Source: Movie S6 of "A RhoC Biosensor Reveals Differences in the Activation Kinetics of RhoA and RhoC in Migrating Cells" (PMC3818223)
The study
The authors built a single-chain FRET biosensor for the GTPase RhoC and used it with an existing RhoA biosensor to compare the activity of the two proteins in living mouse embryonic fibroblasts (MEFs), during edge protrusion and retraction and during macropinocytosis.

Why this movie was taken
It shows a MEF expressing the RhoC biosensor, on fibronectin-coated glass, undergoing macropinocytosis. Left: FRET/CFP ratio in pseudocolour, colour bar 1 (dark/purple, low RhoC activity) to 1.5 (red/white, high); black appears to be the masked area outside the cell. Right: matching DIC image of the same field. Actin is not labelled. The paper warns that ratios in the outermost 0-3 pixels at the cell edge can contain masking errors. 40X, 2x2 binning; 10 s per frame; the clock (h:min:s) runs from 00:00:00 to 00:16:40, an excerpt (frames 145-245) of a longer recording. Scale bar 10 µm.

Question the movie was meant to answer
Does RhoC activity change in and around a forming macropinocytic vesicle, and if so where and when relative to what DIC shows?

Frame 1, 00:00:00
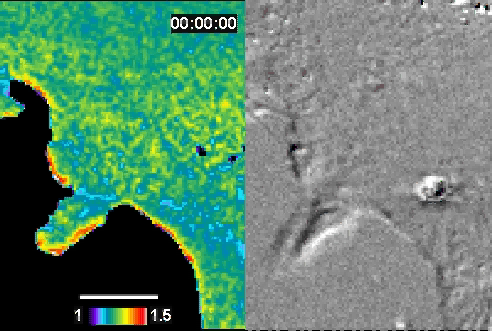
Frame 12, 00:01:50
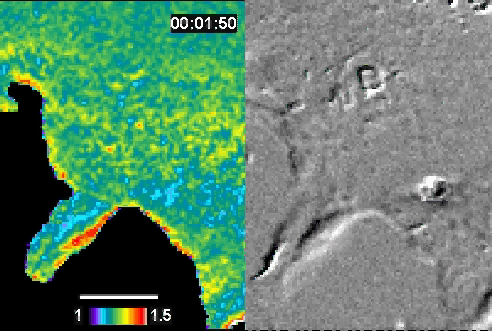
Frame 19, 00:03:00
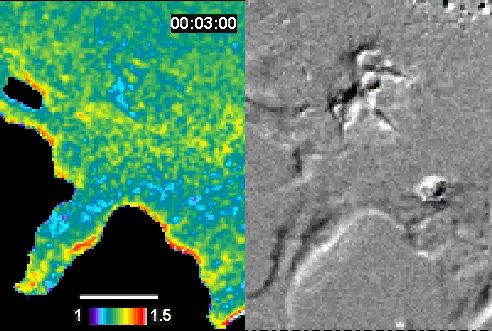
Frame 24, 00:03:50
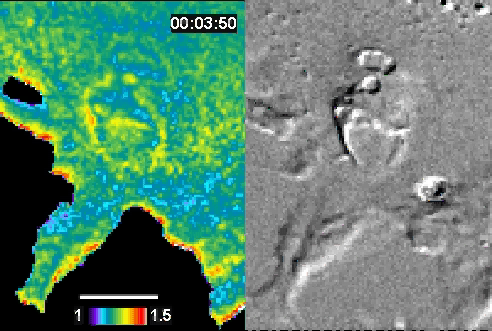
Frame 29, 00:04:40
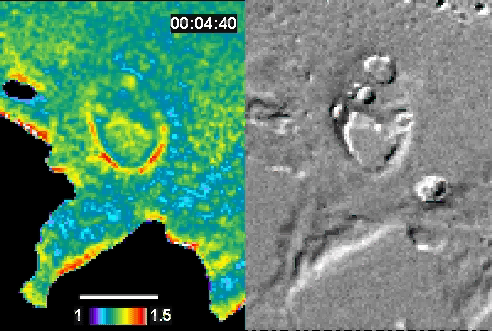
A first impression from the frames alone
One image-axis rule predicts which boundaries read high or low in RhoC ratio. Seen: edges where cytoplasm lies on the same side as at the concave margin read high. These are the concave margin, the lobe's inner flank, the notch margin, and the side of each vacuole and of the marginal gap farther from the concave margin. Edges of opposite orientation read low: the lobe's outer flank, the near side of each vacuole and the near side of the gap. The rim flips from high to low where the margin turns at the notch. Inference: a small FRET/CFP registration offset could produce part of all these asymmetries, so the inner/outer flank difference given in the summary as possible biology is weaker than it looked. The rule cannot be the whole story: the inner-flank band is several pixels deep at frame 12, and rim strength changes strongly with time at fixed orientation.

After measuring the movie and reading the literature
Slight camera misalignment may explain two-sided vesicle signal
In this one movie, cell and vesicle edges facing one direction of the picture read high in RhoC signal and edges facing the other way read low, which a sub-pixel misalignment of the two cameras could produce but which could not be tested directly, and the bright ring around the forming vesicle does not follow the rule.

The deciding tests, raw-channel shifting, beads or turning the dish, cannot be run here, so the cause below is inferred. Everything concerns one cell and one macropinocytosis event.

Movie S6 reads RhoC activity as a FRET/CFP ratio. Its late vacuole is orange on top and blue below. The first reader proposed that this, and the reading of other edges, follows one picture axis. The sign rule holds: the lobe's inner flank exceeds its outer flank in 99 of 100 frames, the down-facing notch margin exceeds the up-facing part in 100 of 100, the gap's far side exceeds its near side in 85 of 85, and the vacuole's top exceeds its bottom in 22 of 22. Two touching vesicles each show their own high-to-low alternation in 4 of 4 frames, weakly in the upper one. Axes are similar, not identical: 100 degrees for the margin, 119 for the gap, 105 at the vacuole wall, drifting to about 140 deep in the lumen.

The paper used two cameras aligned by calibration and morphing. A small leftover offset would give this pattern. With assumed intensity profiles, a shift of 0.3-0.7 pixel fits best; it removes over half of the vacuole's variance but only about a quarter of the margin's, and reversing it makes both worse. A synthetic cell without shift shows no asymmetry. I hold this at about 72%, for this movie only.

Several results go against a complete account. No other movie cleanly shares the axis: S1 is similar but confounded, S2 reversed, S3 weak, S4 nearly even, and S5's single vacuole is uniformly high. Down-facing rim strength varies from 1.27 to 1.42 at fixed orientation, and the lobe band is deepest around frame 12. The vacuole has a small net deficit, -0.022 in 22 of 22 frames. The cell never turns, so real polarity remains possible. The DIC shear axis is about 60 degrees away at the wall, which weakens but does not remove that rival.

Most important, the forming-cup ring breaks the rule. It is high on left, right and lower sides, and its lower side, where the shift should help most, is the weakest in 8 of 9 frames. The offset alone therefore does not explain the paper's ring claim; other ratio errors were not tested there. The absence of net vacuole excess agrees with its statement of no burst.

The passages read do not discuss the dipole, though Fig 2B shows it. The nearest opened paper, PMC8418531, treats noise-driven false edge gradients, not misalignment. Practical reading: the two-sided vacuole and flank contrast in this movie should not be taken as RhoC polarity without a registration check.

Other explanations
1. Real RhoC polarity of margin and vacuole, about 14% as main cause. For: the cell never turns, so cell and image axes are confounded; rim strength changes at fixed orientation. Against: the sign holds on both flanks of a lobe, a notch, an enclosed gap and each of two touching vesicles.
2. Low-signal noise, masking or background-subtraction error, about 6% as cause of the asymmetry. It gives the same sign on all sides; noise without shift gave amplitude 0.004. It can contribute to the orientation-independent rise and to the small vacuole deficit.
3. DIC prism shear in the fluorescence path, about 5%. The DIC pole is -135 deg against -72 to -75 for the ratio at the wall, about 60 deg apart, but at rho 0.4-0.5 the ratio pole is about -45. Not collinear with the shear axis, not fully excluded.
4. Motion between channels, about 2%. The paper says acquisition was simultaneous; I did not compare still and moving edges.
5. Display artefact, about 1%. A colour table alone cannot depend on orientation.

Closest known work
Nearest opened: PMC8418531 (passages), same laboratory. Same: false ratio gradients at cell edges can look like activity. Differs: the cause treated is noise and background subtraction; the passages read do not treat edges of opposite sign by orientation, and alignment appears only as a bead-based step.
PMC4010534 (passages): Cdc42 sensor, same two-camera alignment wording; no orientation test in the passages read.
PMC5954143 (not opened, abstract): chromatic shift must be corrected for precise registration; not ratio imaging of vesicles.
That misaligned channels give a bright side and a dark side is general knowledge; my searches found no paper saying so for this case. Left as new: only that Movie S6 and Fig 2B show this pattern.

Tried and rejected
First edge fit included scale-bar lettering and the gap; redone. A check returned empty bins through a labelling bug; replaced by a check. DIC-shear alignment: about 60 deg off at the wall. One shared axis for all movies: rejected. Pure shift for the cup ring: rejected, lower side weakest in 8 of 9 frames. My own first statement that the vacuole signal cancels exactly was corrected: the net is -0.022 in 22 of 22 frames. S5 circle fits were offset from the DIC outline in some frames.

